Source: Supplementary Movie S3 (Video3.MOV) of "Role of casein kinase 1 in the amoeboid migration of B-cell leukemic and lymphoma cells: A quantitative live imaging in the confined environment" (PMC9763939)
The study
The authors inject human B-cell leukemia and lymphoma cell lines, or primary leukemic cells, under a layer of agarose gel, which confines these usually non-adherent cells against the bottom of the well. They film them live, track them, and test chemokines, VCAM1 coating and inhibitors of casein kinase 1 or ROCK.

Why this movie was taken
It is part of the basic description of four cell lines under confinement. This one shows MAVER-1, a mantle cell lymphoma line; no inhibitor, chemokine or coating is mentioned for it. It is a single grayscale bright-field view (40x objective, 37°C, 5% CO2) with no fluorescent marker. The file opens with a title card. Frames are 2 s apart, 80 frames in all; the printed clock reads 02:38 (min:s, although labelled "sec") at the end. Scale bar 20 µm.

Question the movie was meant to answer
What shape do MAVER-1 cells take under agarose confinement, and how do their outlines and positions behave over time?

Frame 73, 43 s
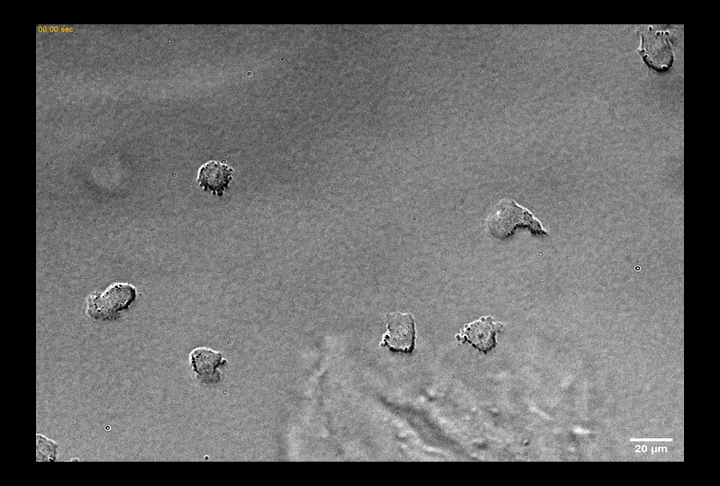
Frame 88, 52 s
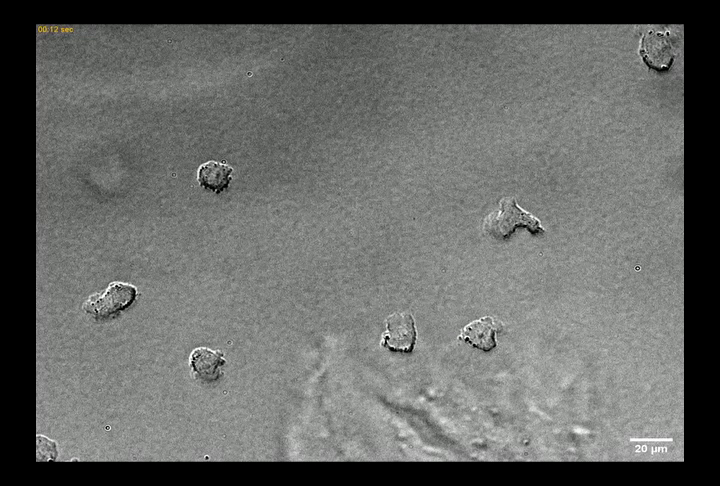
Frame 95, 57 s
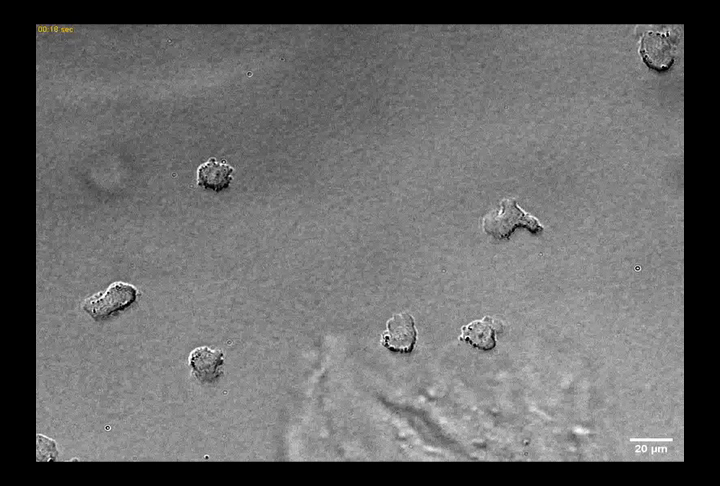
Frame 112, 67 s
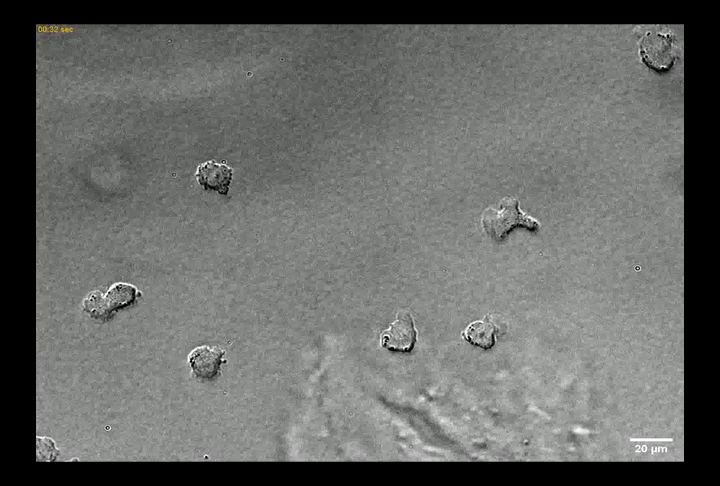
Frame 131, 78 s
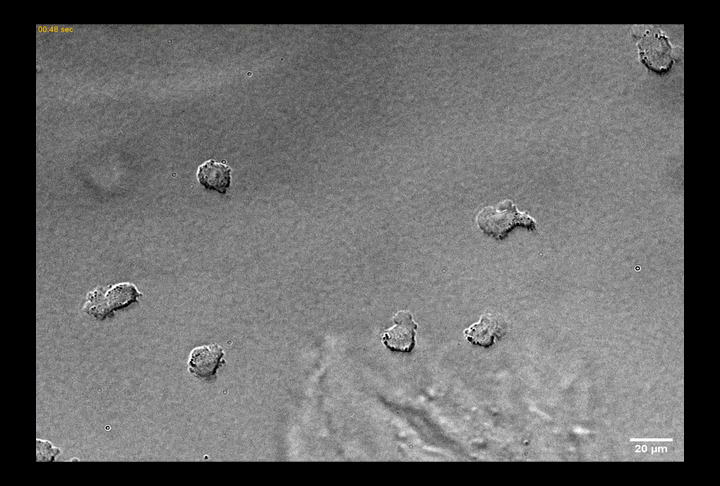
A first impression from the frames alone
The cell appears to travel past a side protrusion site that stays nearly fixed relative to the substrate. Seen in frames: from clock 00:00 to about 01:54 the flank lobe, the knobs left by its breakdown and the later neck bleb all sit at nearly the same place in the field, within roughly 2 µm. Over most of that time the broad front and the tail move about 8-9 µm and 7-8 µm. The site therefore passes from near the front to the neck in the cell's own frame. A later stub on the broad lobe also stays near one place while the front advances. Established knowledge: in amoeboid migration with effective traction, cortical features can stay still against the substrate while moving rearward in the cell frame. Inference: the site may mark cortex coupled to glass or gel, giving a label-free readout of traction in a line expected to adhere weakly. The notes treat the lobe, knobs and bleb as separate events and do not comment on the shared position.

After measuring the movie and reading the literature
Crawling lymphoma cell slides past a fixed bump
In one squeezed lymphoma cell that crept about 9 µm, a bump on one side stayed within about 2.5 µm of the same spot on the dish, so the cell slid past its own bump, much as crawling amoebae are already known to do.

Grip on the surface, the interesting part of the first reader's idea, cannot be tested here: the movie is bright-field, without contact, actin or force imaging. What can be tested is where the bump sits, and only 1 MAVER-1 cell travelled far enough.

That cell crawls left for about two minutes: front 10 µm, tail 7.6 µm, centre 8.5 µm. On its upper side a thin lobe near the front shrinks to two dark clumps, which come together under a bright-rimmed bleb that by then sits at the neck. In every 2 s frame from 44 to 98 s this is one continuous site. Its apex stays at x = 503-514 px, about ±2.5 µm, with a slow forward drift of 2-3 µm after 60 s. The observation holds, slightly less tightly than first stated.

Drift of the field is excluded. Within the cell, 3 of 3 tracked granules move forward 6.7-8 µm past the bump, so it is not the still point of a cell that only stretches. A second stub on the same side also stays, though the front moves little in that period.

An automatic test asked whether side outlines fit 'fixed to the dish' or 'moving with the cell'. In the MAVER-1 cell it is weak: 4/6 windows, 2/4 without overlap. The upper flank is fixed in 3/3, the lower flank in 1/3 by negligible margins. In the other lines most windows are fixed in 2/2 HG-3, 4/4 MINO and 7/11 MEC-1 cells. Outlines moved rigidly along the same tracks give ratios near 1, against medians of 0.00 (HG-3), 0.00 (MINO) and 0.33 (MEC-1). The behaviour is thus common but not universal in this assay.

The simplest reading is that side protrusions keep rough register with the surface while the cell moves past. Whether they hold the plastic, hold the gel, or are merely left behind is open. The cells carry alpha-4 and beta-1 integrin subunits and sit on ibiTreat plastic, so adhesion is possible, but 'a label-free readout of traction' is not established.

In the parts read, the source paper says only that these cells oscillate around one spot with dynamic protrusions; Figures 1, 2, 5 and 6 show stills, tracking and markers. The phenomenon is known: in crawling Dictyostelium, side bumps are stationary relative to the surface, lie near contact sites, and move in cells kept off it (PMC3305346). What remains is a new cell type and, in one cell, a protrusion that changes form at one fixed spot.

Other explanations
1) No special grip: an unattached bump left in place while the cell reshapes by one-sided extension and retraction (about 20%). For: the paper says this line oscillates in place, the centroid reverses after 114 s, and only the upper flank is clearly fixed. Against: the tail moves 7.6 µm and granules fore and aft move 6.7-8 µm, so it is not just the still point of a stretching cell.
2) A pit or debris in gel or plastic on which the cell catches (about 7%). For: the spot is never uncovered, so it is not excluded. Against: a second stub is also still, and nothing is visible there.
3) Three separate protrusions coinciding by chance (about 2%). Against: continuous hand-over.
4) Drift, repeated frames or display artefact (<1%). Against: a check. The authors' tracking macro includes image stabilisation; whether it was used for this movie is not stated in what I read, and translation of whole frames could not fix the bump alone while the granules move.

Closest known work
PMC3305346 (Driscoll et al. 2012, passages opened): in crawling Dictyostelium, curvature bumps at the sides 'appear stationary relative to the surface' and move back in the cell frame at 10.9 µm/min, comparable to cell speed (26 cells). Reflection imaging places them near surface contact, and bumps move in cells kept off the surface. Same: the phenomenon, and grip as the reason, with controls this movie lacks. Left as new: a human B-lymphoma cell under agarose, and one fixed site changing from lobe to knobs to bleb, in one cell.
Seen only as search abstracts, not opened: PMC12019219 (friction and retrograde flow without focal adhesions), PMC7588466 (friction impeding actin flow in blebbing germ cells), PMC5725580 (actin flow and LFA-1 in leukocytes). As far as the abstracts show, none treats a fixed side bump.

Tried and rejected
First cross-movie segmentation failed because of the black frame border (no windows); cropped and rerun, then counted per cell and without overlap. That test kept only windows with peak correlation >0.5, dropping 5/12 HG-3, 5/62 MEC-1 and 7/32 MINO windows. Windows with >=6 µm travel exist only in HG-3 (2/2, 1 cell) and MEC-1 (13/18, 4 cells); none in MAVER-1 or MINO. In MAVER-1 the shift per 10 s is only 1-2 px, near the limit of the test. Tracking of the lower-flank corner jumped between 496 and 503 px and is not used. The 'still point of a stretching cell' was rejected because front, tail and granules all advance.

